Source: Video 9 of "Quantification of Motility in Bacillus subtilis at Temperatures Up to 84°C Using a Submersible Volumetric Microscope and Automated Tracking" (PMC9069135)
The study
The authors submerge a digital holographic microscope in a heated water bath, record Bacillus subtilis (type strain ATCC 6051) in a 1 mm deep chamber at rising temperatures, and use automated tracking to study swimming.

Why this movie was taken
It is a control for non-biological motion. The cells were killed in boiling water for 30 min, washed, and put in motility medium at the same concentration as live samples. The sample is at 84 °C. Holograms were numerically reconstructed in amplitude, and one focal plane is shown in greyscale, so objects at other depths are out of focus. There is no stain or fluorescent marker and no track overlay. Listed as 260 frames at 15 frames/s (the file has 264). Single panel, scale bar 20 µm, field about 180 µm wide.

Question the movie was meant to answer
What motion, if any, do killed cells show at this temperature, and what is its character?

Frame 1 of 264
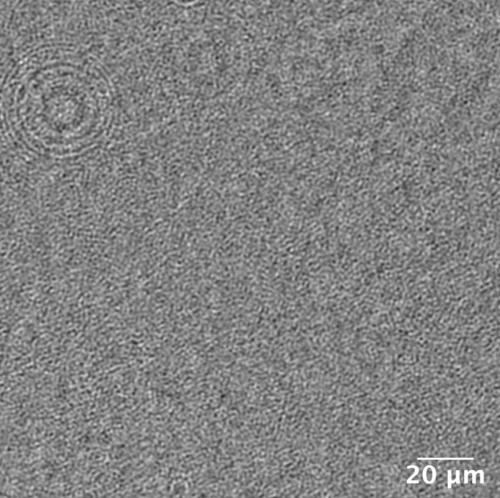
The system is a suspension of boiled *Bacillus subtilis* at 84 °C, and any motion in it should be passive. A live cell is a rod a few micrometres long, pushed by many flagella along its body. Ions flowing in across the energized membrane turn the motors, and the filaments bundle to drive runs broken by tumbles. Thirty minutes of boiling should denature motor proteins and abolish the membrane's ion gradient, so these bodies should be unable to swim; any heat-resistant spores that survived would be dormant and non-motile.

What remains is thermal jostling, sinking and carriage by fluid flow. Water at 84 °C is roughly a third as viscous as at room temperature, so Brownian motion should be about three times more diffusive, and slight heating differences could drive convection across the 1 mm chamber. The test is whether the bodies jitter independently, drift together, or travel on paths that could pass for swimming.

At this moment, no body can be confidently identified as a sharp rod in this plane. One scatterer well above or below it casts rings about 40 µm across, far wider than a cell, and two smaller ones are cut off at opposite edges of the field. Any of them could be a dead cell, a clump or debris, and one frame cannot reveal motion.

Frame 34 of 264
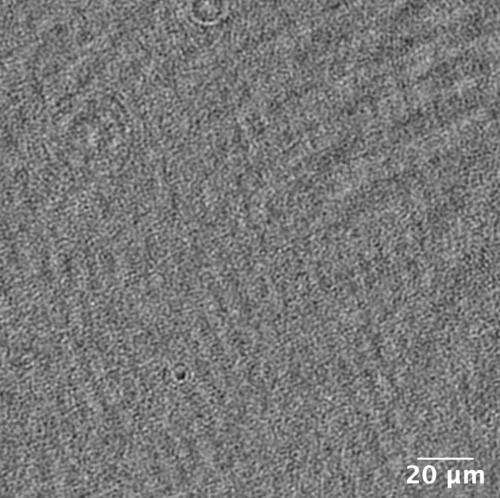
The suspended bodies are being carried, probably by fluid flow, far faster than thermal jostling can take them. One of the edge bodies has travelled about 42 µm into the field in 2.2 s, or 19 µm/s, along a nearly straight path at almost constant speed, and its rings have tightened as it neared the focal plane. I estimate that Brownian motion would move a cell-sized body only about 3 µm in that time.

Other scatterers move quite differently. The large ringed one drifts at about 6 µm/s, some 40° off the exact opposite direction, and the smaller one at the far edge creeps obliquely against the fast body at only 2 to 3 µm/s. Two fainter bodies are also moving, one against the fast path at about 3.5 µm/s and one partly along it at about 8 µm/s. Stage drift would shift all of them alike, so it cannot explain this. Convection probably can, since a closed heated chamber must return the fluid it carries. Sinking or rising may add to it, and the small body could be debris or a bubble.

The fast path matches the 18.6 µm/s reported for live *B. subtilis* in liquid [PMC7298715], so speed alone would not prove swimming here.

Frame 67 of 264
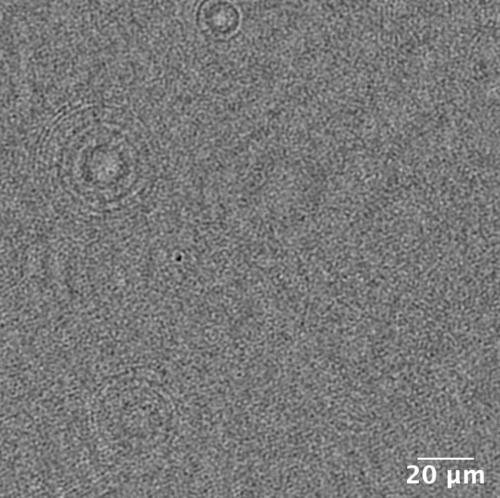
The suspension is still being carried rather than swimming. The compact body goes another 42 µm in 2.2 s, about 19 µm/s, almost unchanged from before. Over roughly 80 µm in total it neither pauses nor turns sharply. Its wander about the path corresponds to a diffusion coefficient of about 1 to 2 µm²/s, which is what water at 84 °C should give a body one to two micrometres across, and so fits a cell. A bubble that small should rise at only a few µm/s, so buoyancy is an unlikely cause of this speed. Live *B. subtilis* would usually tumble within a few seconds, so this persistence favours transport, though it cannot settle it alone.

Three out-of-focus scatterers drift against the stream: the smaller at about 3 µm/s, the larger at about 5.5, and a fainter one, near the side from which the compact body came, at about 6. The fainter one has been present from the start and stands out more now because the background noise has fallen, not because it changed depth. A single dead cell should sink at only about 0.2 µm/s in water this hot, so these bodies are probably carried by return flow or are heavier clumps.

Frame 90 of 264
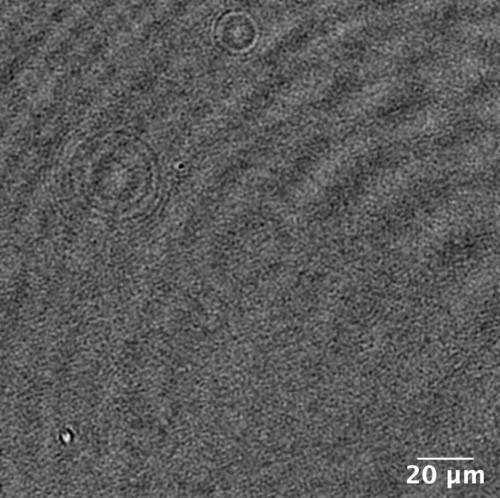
The bodies near the focal plane now appear to share one current, which strengthens the case for passive transport. A second compact body enters along the same side of the field and covers about 18 µm in 1 s, nearly parallel to the first, which is roughly 105 µm ahead and moves at about 22 µm/s. Live *B. subtilis* cells would choose headings independently, although two matching paths could still be coincidence.

The first body slips past a blurred scatterer that is moving the opposite way. Three blurred scatterers drift against the pair at roughly 4 to 5 µm/s, and a fourth, very faint one moves at about 5 µm/s on an oblique heading partly along the stream. The fluid therefore does more than pass in two opposite layers, although a convection cell that varies both with depth and sideways could still carry all of them.

The newcomer's oblong outline turns from tilted to lying across its path within about 0.5 s, then becomes ringed and rounder. It could be a dead rod turned by shear or thermal rotation, but its rings are also widening as it leaves focus, which changes its outline too. The diagonal bands come and go as interference, so they do not reveal streaming fluid.

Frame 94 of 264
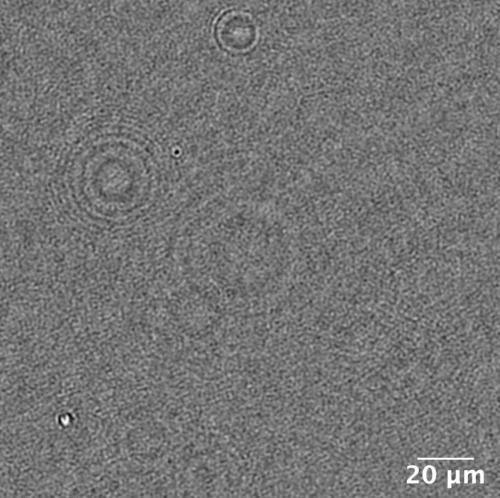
The same passive carriage continues, with no sign of propulsion starting or stopping. Over 0.27 s the two compact bodies move about 5 to 6 µm each, or 20 to 22 µm/s, in steady steps and on headings within roughly 15° of each other. I estimate that thermal jostling displaces a cell-sized body by about 1 µm along any axis in this time, so a current still dominates, though Brownian motion could account for some of the small difference in heading.

The sharper blurred scatterer barely shifts, and the larger one moves no more than about 1 µm. Their earlier opposing drift would amount to only about 1 µm here, so jostling could hide it; this interval neither confirms nor rejects opposite flow at another depth.

The second compact body changes outline slightly between frames. A dead rod turning thermally could look this way, but so could a small focus change, and its identity as a cell remains unproven.

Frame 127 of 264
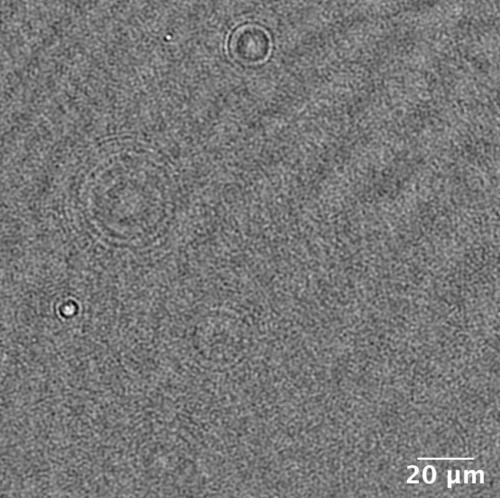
The killed suspension is still being carried by a current, and that current also moves bodies through depth. Over 2.2 s the two compact bodies travel about 42 and 41 µm (about 19 µm/s), on headings within about 6° of each other, and stay roughly 105 µm apart. Their relative position shifts by only about 5 µm, mostly sideways, which I estimate is what independent Brownian motion would produce. Live *B. subtilis* cells would not be expected to hold speed and heading this closely for so long.

About half way through, the first body crosses the focal plane and its centre reverses contrast. The second, already on that far side, recedes from focus with widening rings. Both are thus probably moving the same way in depth, as one oblique stream would carry them.

A third, out-of-focus body on the near side of focus follows almost the same heading at about 23 µm/s, faster than the compact pair, so the stream is more than a thin layer. Three older blurred scatterers drift broadly against it at about 3 to 5 µm/s, so the last interval's apparent pause was probably jostling. Convective shear fits, although sinking of heavier clumps could contribute.

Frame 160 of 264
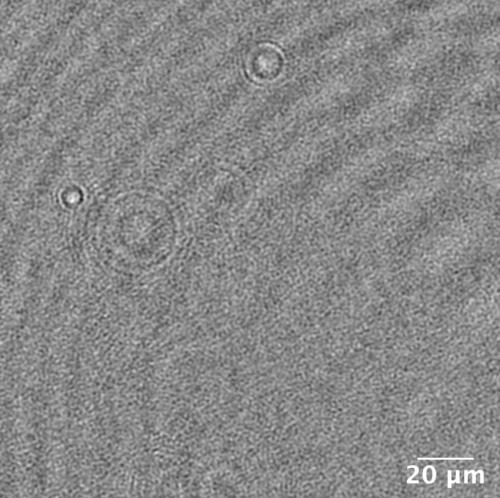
The killed suspension still moves passively, and the current looks sheared with depth. The second compact body travels about 40 µm in 2.2 s (18 µm/s), nearly straight and without a pause. The out-of-focus third body runs almost parallel to it but covers about 52 µm, or 24 µm/s. I estimate jostling at only 2 to 3 µm over this time, so the 12 µm difference probably reflects faster fluid at the third body's depth, which lies on the other side of the focal plane. The first compact body leaves the field at about 19 µm/s, with no turn or stop.

The third body's rings shrink while the second's widen. On opposite sides of focus, that means both are probably being carried the same way in depth, so the stream runs obliquely to the plane.

The two older blurred scatterers drift against this stream at about 5 and 4 µm/s, and a third, fainter one leaves the field in the same direction at about 5.5. The larger one's rings do not change size and the smaller one's shrink by only about 2%, so neither changes depth much. Both faster bodies pass the larger one without visible deflection, consistent with separation in depth. No body shows a run-and-tumble pattern.

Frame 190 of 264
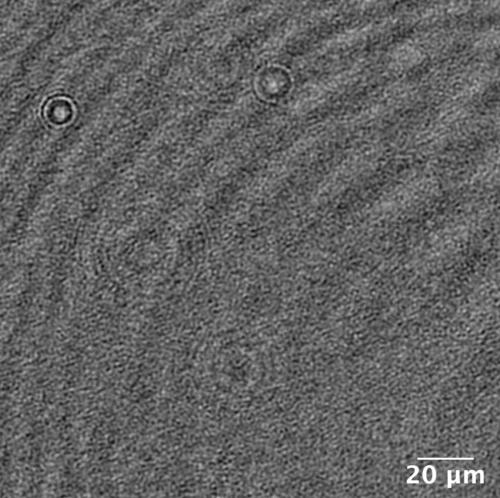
The killed bodies are still being carried passively, and the second compact body seems to be moving through the depth of the current. It travels about 31 µm in 2.0 s, slowing from 18 to roughly 16 µm/s with no turn or pause, while its rings go on widening, from about 8 to 12 µm, so it is still receding from the focal plane. The 5 µm shortfall is more than twice the roughly 2 µm of jostling expected along its path, so it has probably drifted into slower fluid.

A further out-of-focus body has come in at the edge where the others entered and follows the same course at about 21 µm/s, while the third body continues at about 23 µm/s. Both lie on the other side of focus, so the stream appears faster there. All three headings fall within roughly 15°, which independent live swimmers would not be expected to share.

The two older blurred scatterers drift against them by nearly identical steps, each about 4 µm/s. That agreement suggests a common return flow, although similar clumps sinking together could match it.

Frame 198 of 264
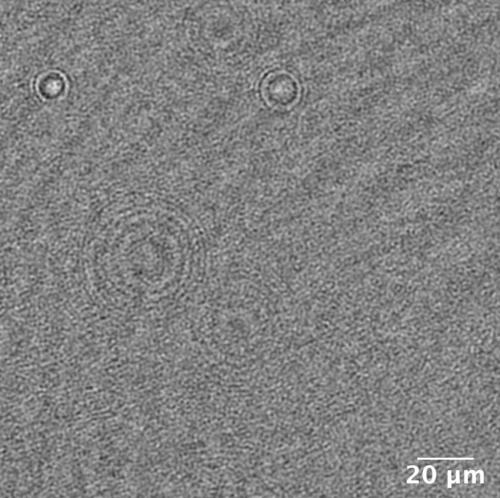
The killed bodies are still carried passively, and the two on the near side of focus still outrun the compact one beyond it, which supports a current sheared with depth. Over 0.53 s the second compact body moves about 9 µm (18 µm/s), while the faint third and newest bodies cover roughly 12.5 and 14 µm, or about 23 and 26 µm/s. Their faint centres make these values uncertain by a few µm/s, and jostling adds about 1 µm per axis, so the gap is clearer over the longer intervals than here. The three headings stay within about 15° of each other.

The compact body's speed over so short a step is uncertain by nearly 2 µm/s from jostling alone, so this does not show that its recent slowing has ended.

The two older blurred scatterers keep drifting against the stream, by about 3 and 2.5 µm, both roughly 25 to 45° off its exact opposite. That is about 5 µm/s each, close to their earlier pace within jostling. No body turns sharply or pauses as a tumbling swimmer would.

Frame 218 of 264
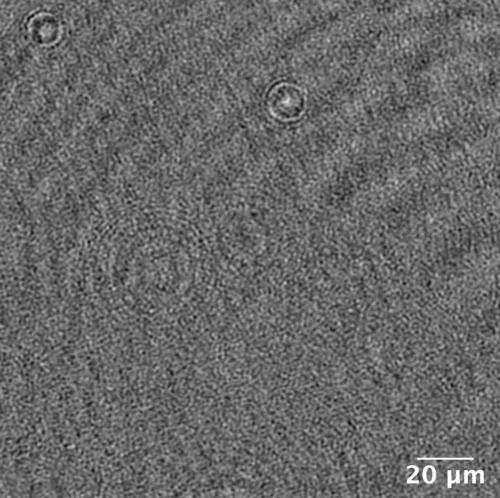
The killed bodies are still being carried passively, and the second compact body has probably entered slower fluid. It covers about 21 µm in 1.33 s, or 16 µm/s, in steady steps. Over the last 3.9 s it has averaged about 16 µm/s, down from 18 to 19 when it was closer to focus. That is a shortfall of roughly 8 to 9 µm, where its jitter should spread it by only 2 to 3 µm along its path.

The faint newest body covers about 32 µm, or 24 µm/s, on a heading within roughly 15° of the compact body's. It lies on the other side of the focal plane, so the stream seems to slow from that side through focus to the compact body's depth. The third body leaves the field without visibly turning.

The two older blurred scatterers both drift against the stream, the smaller at about 4 µm/s and the larger at roughly 5, at a steady pace. Convective return flow fits, but sinking clumps remain possible. No body shows run-and-tumble motion.

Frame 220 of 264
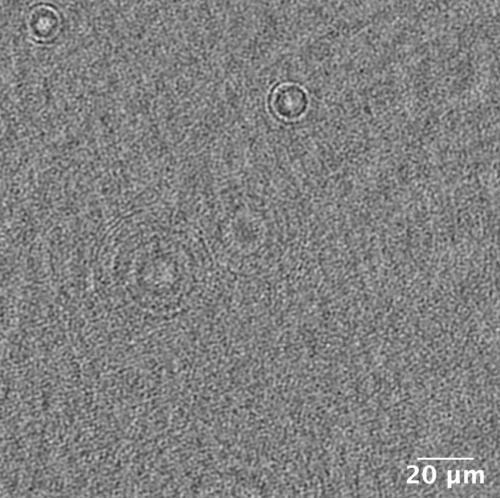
The killed suspension is still being carried passively, with no visible change in behaviour. The second compact body advances about 2 µm in 0.13 s, or roughly 15 µm/s, on its established course. This agrees with its recent average of 16 µm/s but is too short a step to test whether it has entered slower fluid. Its rings stay about 12 µm wide, so no further change in depth is resolved.

The smaller blurred scatterer shifts about 1 µm, almost entirely sideways to the stream. I estimate thermal jostling at about 0.7 µm per axis over this time, while its 4 µm/s opposing drift would add only about 0.5 µm, so Brownian motion can easily mask the slow flow here. The larger scatterer and the newest body are too faint for reliable steps; their rings look clearer mainly because the interference bands fade. At this timescale, jostling rivals the slow drift, but the faster stream still stands out.

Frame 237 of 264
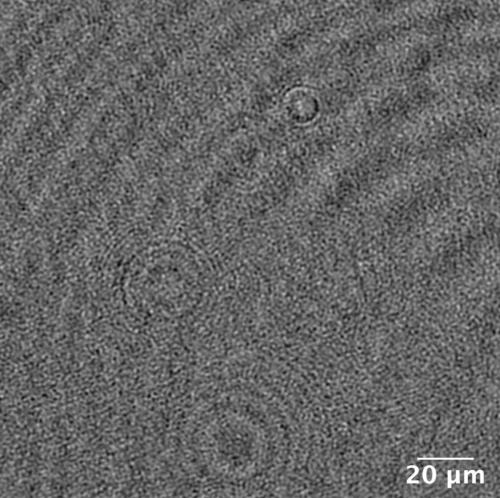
The killed bodies are still being carried passively, and another member of the stream has arrived. The second compact body leaves the field at about 16 µm/s with no turn, close to its recent average. The faint newest body continues on the same course, covering about 29 µm in 1.13 s (25 to 26 µm/s). A further, strongly blurred body enters at the edge where the others did and runs nearly parallel at roughly 20 µm/s, although it is measurable only over the last part of the interval. Its wider rings put it farther from focus, probably on the same side as the newest body, so the fast stream extends deeper on that side without obviously speeding up.

The larger old scatterer drifts against the stream at about 5 µm/s. The smaller one moves about 4.5 µm, mostly sideways and in uneven steps. I estimate jostling at about 1.5 µm per axis here, so Brownian motion could contribute, with perhaps some cross-flow. Neither moves like a swimmer.

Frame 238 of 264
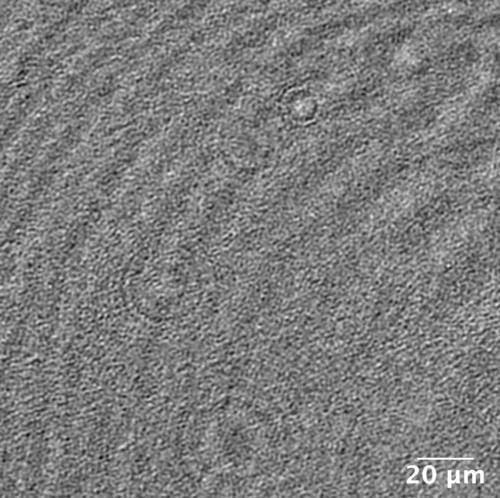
The killed suspension shows no resolvable change in behaviour over this single 0.07 s step. At the speeds measured so far, the stream should carry a body only about 1 to 1.5 µm and the slow opposing drift about 0.3 µm, while thermal jostling should be roughly 0.4 µm per axis. The most sharply ringed body shifts by less than about 1 µm, which jostling alone could produce, and the two strongly blurred bodies stay in place within the uncertainty of their faint centres.

The background bands and noise rise for this one frame and make the fainter rings look broken, but the rings themselves keep their strength. This is a flicker in hologram quality, and not cells lysing or leaving the plane. No body makes a jump that would suggest propulsion, but one step this short cannot separate swimming, flow and diffusion. The case for passive carriage still rests on the longer, shared tracks.

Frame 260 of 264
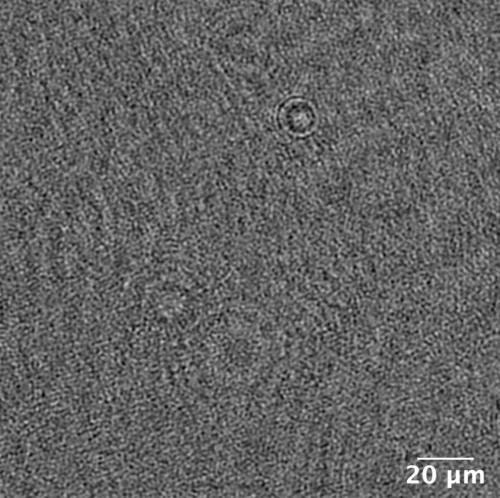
The killed bodies are still carried passively, with two opposing drifts persisting almost to the end of the movie. Over 1.5 s the two strongly blurred bodies in the main stream keep the same course and nearly the same pace, covering roughly 34 and 33 µm (about 23 and 22 µm/s). Their headings agree within a few degrees, although the trailing one's wider rings put it farther from focus, so the stream varies little over the depth between them. Independent swimmers would not be expected to match this closely.

The two older scatterers move the other way, the larger by about 6 µm (4 to 5 µm/s) and the smaller by about 4 µm. The smaller one advances unevenly, which fits slow drift plus about 1.7 µm of jostling per axis. It is not visibly deflected as the faster body passes beside it. Return flow explains this best, because both scatterers jostle about as much as a single cell should and a clump big enough to sink this fast would jostle far less. None shows a run-and-tumble path.

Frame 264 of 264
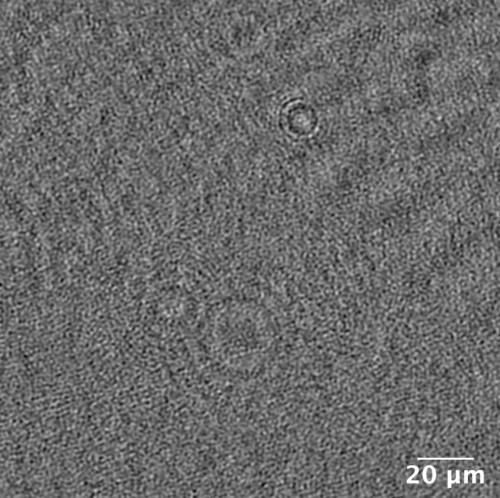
The killed suspension ends as it has run throughout: its bodies are carried passively, with no propulsion apparent. Over this last 0.27 s the two blurred bodies in the main stream each advance about 6 µm, or roughly 23 µm/s, on nearly the same course. The two older scatterers shift the opposite way by only about 1 µm, which jostling alone could produce, so their slow opposing drift rests on the longer tracks.

The movie's answer is that dead cells at 84 °C can show two passive motions: thermal jostling, and directed carriage, probably by convection. The jostling corresponds to a diffusion coefficient of roughly 0.7 to 1.6 µm²/s for the best-tracked bodies, as expected for cell-sized objects in water this hot. Bubbles or clumps large enough to rise or sink at the speeds seen should jostle less, so buoyancy is an unlikely driver. The carriage reaches swimming-like speed, so a tracker using speed or straightness alone could mistake it for motility. Shared headings and the absence of run-and-tumble tracks argue against swimming. The bodies' identity as single cells remains unproven.

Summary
Live *B. subtilis* swims by turning flagellar motors with an ion gradient across its membrane. Boiling should destroy both the motors and the gradient, leaving only jostling, sinking or rising, and carriage by fluid. The movie fits that. From the start a compact body moved at about 19 µm/s, close to the 18.6 µm/s reported for live cells in liquid [PMC7298715]. A second entered at about 5 s, and the pair kept roughly 105 µm apart on nearly parallel paths until the first left at about 9 s. From about 6 s onward, three out-of-focus bodies followed the same course at roughly 20 to 26 µm/s. The first compact body crossed the focal plane at about 7 s, and ring changes in the others suggest that the whole stream ran obliquely through depth. The second body slowed from about 19 to 16 µm/s as it receded from focus.

Two blurred bodies instead drifted broadly against this stream throughout, at 4.7 and 3.3 µm/s, and a third, fainter one did so at about 4.7 µm/s until it left near 10.5 s. Their paths lay roughly 30 to 40° off the exact opposite direction. Two very faint bodies took oblique headings partly along the stream at about 8 and 5 µm/s, so a two-layer flow is too simple. Convection varying with depth and sideways remains most likely. I saw no run-and-tumble path.

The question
The movie answers it in large part. Killed material at 84 °C clearly moves, in smooth, persistent drift plus independent thermal jostling. The jostling of the best-tracked bodies gives about 0.7 to 1.6 µm²/s, what water at 84 °C should give objects one to two micrometres across, and its steps are essentially uncorrelated between bodies. Frames 1 to 67 show the fast straight path, frames 94 to 127 the matched pair, frames 160 to 260 more bodies in the same stream, and the whole movie the slow contrary drift. In the killed control at 28 °C (Supplementary Video 8), bodies drift only about 1.5 to 2.5 µm/s, so the strong flow goes with the hot sample.

About nine bodies were followed in one plane, none proven to be a single cell. Convection is inferred from shared headings and by elimination; nothing in the movie measures temperature or flow directly.

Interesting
The carriage can fool a classifier. Supplementary Video 10 shows tracker output for killed cells at 84 °C, and its tracks match these bodies in place and time, so it is probably the same recording. It labels the long stream tracks that could be matched as non-motile, but briefly labels as motile, around frames 197 to 217, a track lying on the newest stream body. Only a few of about 20 to 35 tracks at any moment are so labelled. Full three-dimensional tracks with size-matched beads would show how often flow passes for swimming.

The slow contrary bodies jostle as much as single cells should, yet move about twenty times faster than the 0.2 µm/s I estimate for a sinking cell. A clump large enough to sink that fast should jostle about three times less. Sinking is therefore unlikely, and return flow is favoured with moderate confidence; tracking with known gravity direction would settle it.

The second compact body changed outline around frames 79 to 94, from oblong and turning to rounder. It could be a dead rod whose wall kept its shape. Confidence is low, since focus changes look similar; refocusing the hologram at each time point would test it.

Fluid flow here rivals swimming speed. Bodies in the live sample at 84 °C (Supplementary Video 7) also share one heading at roughly 8 to 12 µm/s, so drift should be subtracted before motility is judged there. Flow could redistribute cells and nutrients near the upper temperature limit, but that is a guess.

